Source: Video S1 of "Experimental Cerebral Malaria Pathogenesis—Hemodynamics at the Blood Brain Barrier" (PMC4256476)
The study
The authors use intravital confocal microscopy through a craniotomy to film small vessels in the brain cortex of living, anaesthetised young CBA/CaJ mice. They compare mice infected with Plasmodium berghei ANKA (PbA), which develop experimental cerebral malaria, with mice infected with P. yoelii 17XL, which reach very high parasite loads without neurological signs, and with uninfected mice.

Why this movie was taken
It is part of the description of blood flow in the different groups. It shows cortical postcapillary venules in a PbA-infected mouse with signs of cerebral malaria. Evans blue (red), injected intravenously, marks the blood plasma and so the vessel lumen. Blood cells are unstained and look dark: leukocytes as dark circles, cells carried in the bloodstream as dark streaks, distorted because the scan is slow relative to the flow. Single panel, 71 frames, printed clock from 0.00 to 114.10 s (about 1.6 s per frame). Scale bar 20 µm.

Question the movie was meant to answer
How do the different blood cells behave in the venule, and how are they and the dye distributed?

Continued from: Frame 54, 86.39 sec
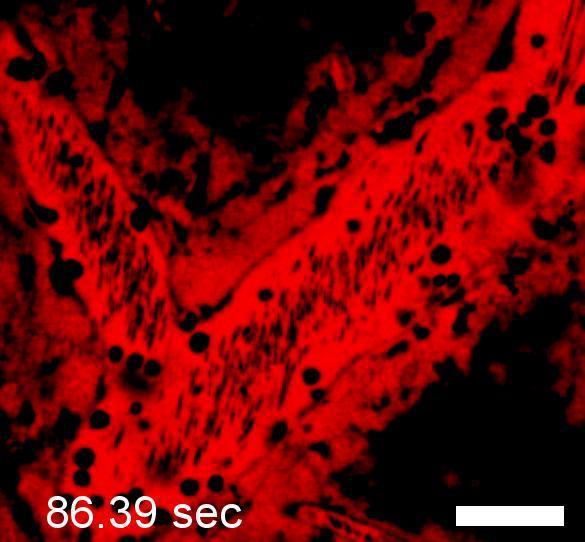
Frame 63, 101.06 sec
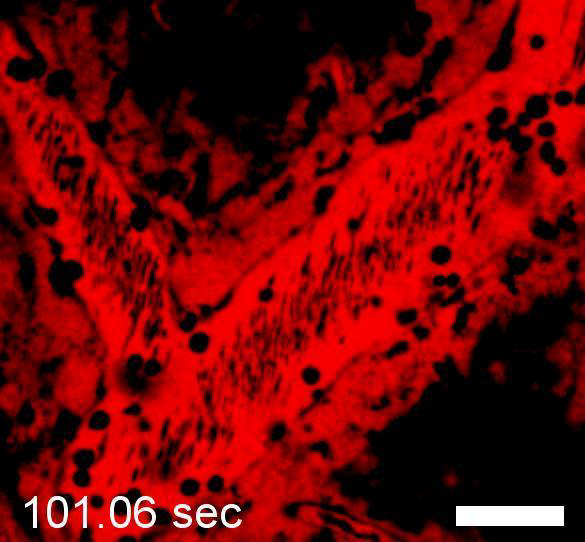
Leukocyte rolling along the upper wall of the broad limb has paused while the bulk flow has not. No roller is evident between the upstream cluster and the junction through 101.06 s, although a cell at the earlier 3–7 µm/s would need about 10 s or more for that stretch. Streaked cells keep filling both cores, so the limit is probably delivery to the wall: leukocytes arrive in bursts, perhaps released in groups upstream.

Elsewhere, contacts remain brief. The leukocyte that had joined the junction neighbours leaves by 88.02 s while the other two hold. On the opposite wall, a small cell touches the large attached leukocyte at 94.54 s and is gone by 96.17 s; another approaches at 99.43 s and is gone by 101.06 s. By 101.06 s two additional leukocytes lie beside the upstream cluster, possibly renewing supply, but too recently to call adherent.

The angular leukocyte in the lower-wall trio elongates and shifts about 1 µm upstream, which suggests crawling against the flow, as T cells do on ICAM-1 in vitro (PMC6527389). A small profile beside the pair near the large cell fades by about 95 s. Past the junction, a small attached cell turns from round to angular, perhaps by spreading or tilting. The main adherent cells have held for over 101 s, and the perivascular dye is now about 30% brighter than at the start.

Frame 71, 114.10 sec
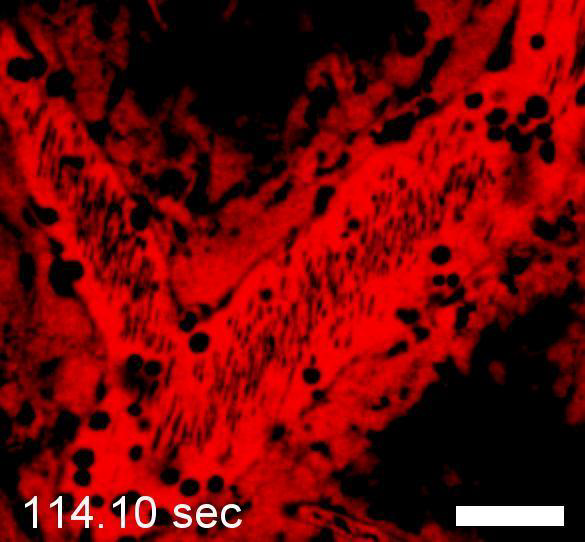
Leukocyte traffic along the inflamed wall revives without a clear new arrest. On the upper wall of the broad limb, a roller clears the upstream cluster and advances about 7 µm between 112.47 and 114.10 s, at roughly 4 µm/s, ending the lull. Two leukocytes bordering the cluster shift about 4–5 µm by 102.69 s, and the one nearer the lower wall is gone by 105.95 s, so their contact was brief.

Along the lower wall, a leukocyte sits beside the large attached cell at 104.32 s and has left by 105.95 s. A second rolls at about 4 µm/s and then nearly 10 µm/s, and by 112.47 s neither remains. Two extra leukocytes lie past the junction at 114.10 s, perhaps part of this traffic.

The small angular cell past the junction is round again, which weakens my suggestion of spreading; tilting or a focus shift fits better. In the lower-wall trio, the elongated leukocyte keeps its shape and place, so spreading still fits there.

The main adherent cells have held for all 114 s while blood kept flowing, so durable adhesion and brief tethering coexist here. The perivascular dye ends about 30% brighter than it began and its faint outer rim about twice as bright, against 8% in the lumen. That fits leakage continuing during filming, though focus or gain drift could add to it.

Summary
Inflamed endothelium lining these cortical venules holds some leukocytes firmly and delays others briefly while blood keeps flowing. The junction cell, much of the upstream cluster and the large attached cell on the broad limb's lower wall hold from 0.00 to 114.10 s, well beyond the usual 30 s adhesion criterion (PMC4102563). One leukocyte joins them during filming: it settles in a lower-wall trio at 35.86 s and stays for about 40 s. Such arrest usually depends on integrins, and blocking LFA-1 prevented leukocyte adhesion in this disease model (PMC3486917), though no adhesion molecule is labelled here.

Other leukocytes move along the walls at about 1–8 µm/s, occasionally faster, toward the junction. Many slow beside attached cells, then leave, as between 66.83 and 68.46 s and again by 76.61 s. A convoy forms around 75–80 s and has cleared by 84.76 s. The upper wall then lacks evident rollers until one passes the cluster by 114.10 s. Streaked cells fill both cores throughout, so adhesion narrows the lumen without stopping flow.

Evans blue already surrounds the venules at the start and brightens steadily: by about 30% in the sleeve and about twofold in its faint outer rim, against 8% in the lumen.

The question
The movie answers this partly. Leukocytes show two clear behaviours: sustained adhesion (compare 0.00, 47.27 and 114.10 s) and wall-associated rolling with temporary delays (66.83 to 76.61 s). Adherent cells occur singly and in groups along the walls and at the junction. Streaked cells, presumably mostly red cells, occupy the core, bordered by a plasma-rich margin.

Dye is strongest in the lumen and weaker and patchy in a perivascular sleeve, while more distant tissue stays dark. In companion movies, uninfected and P. yoelii-infected venules have no such sleeve and cells fill the lumen to the wall, so both features fit cerebral malaria. The movie cannot identify leukocyte types, infected red cells or platelets, or measure core speed. At the printed scale the round cells are only about 2–4.5 µm across, small for leukocytes, so off-centre sections are likely or the scale understates distances and speeds.

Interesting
1. Attached leukocytes repeatedly delay rollers without capturing them (66.83–68.46, 74.98–76.61 and 79.87–84.76 s). They could obstruct the path, shelter it from flow or mark stickier endothelium. I am confident of the delays but not the cause. Faster imaging with labelled leukocytes, local flow tracers and blocking of selectins, ICAM-1 or VCAM-1 could separate these.

2. Some adherent leukocytes are not static. One in the upstream cluster creeps about 3 µm downstream over the movie, while its larger neighbour shifts about 1 µm. In the lower-wall trio one cell shrinks from view between about 57 and 78 s, and an angular cell then sharpens, elongates and edges about 1 µm upstream by 110 s. Crawling, crossing of the wall or a focus shift could explain these. Confidence is moderate for the movements and low for the cause. Three-dimensional imaging of labelled cells with integrin blockade would test this.

3. The perivascular dye brightens while the lumen barely does, most strongly around the upstream end. Continuing leakage would do this, as these venules leak into the perivascular space and neuropil in this model (PMC3486917). The lumen is near the display's ceiling and focus or gain may drift, so confidence is moderate for the rise and low for its cause. A tracer injected during filming, calibrated intensity and labelled astrocyte endfeet would test leakage and containment.

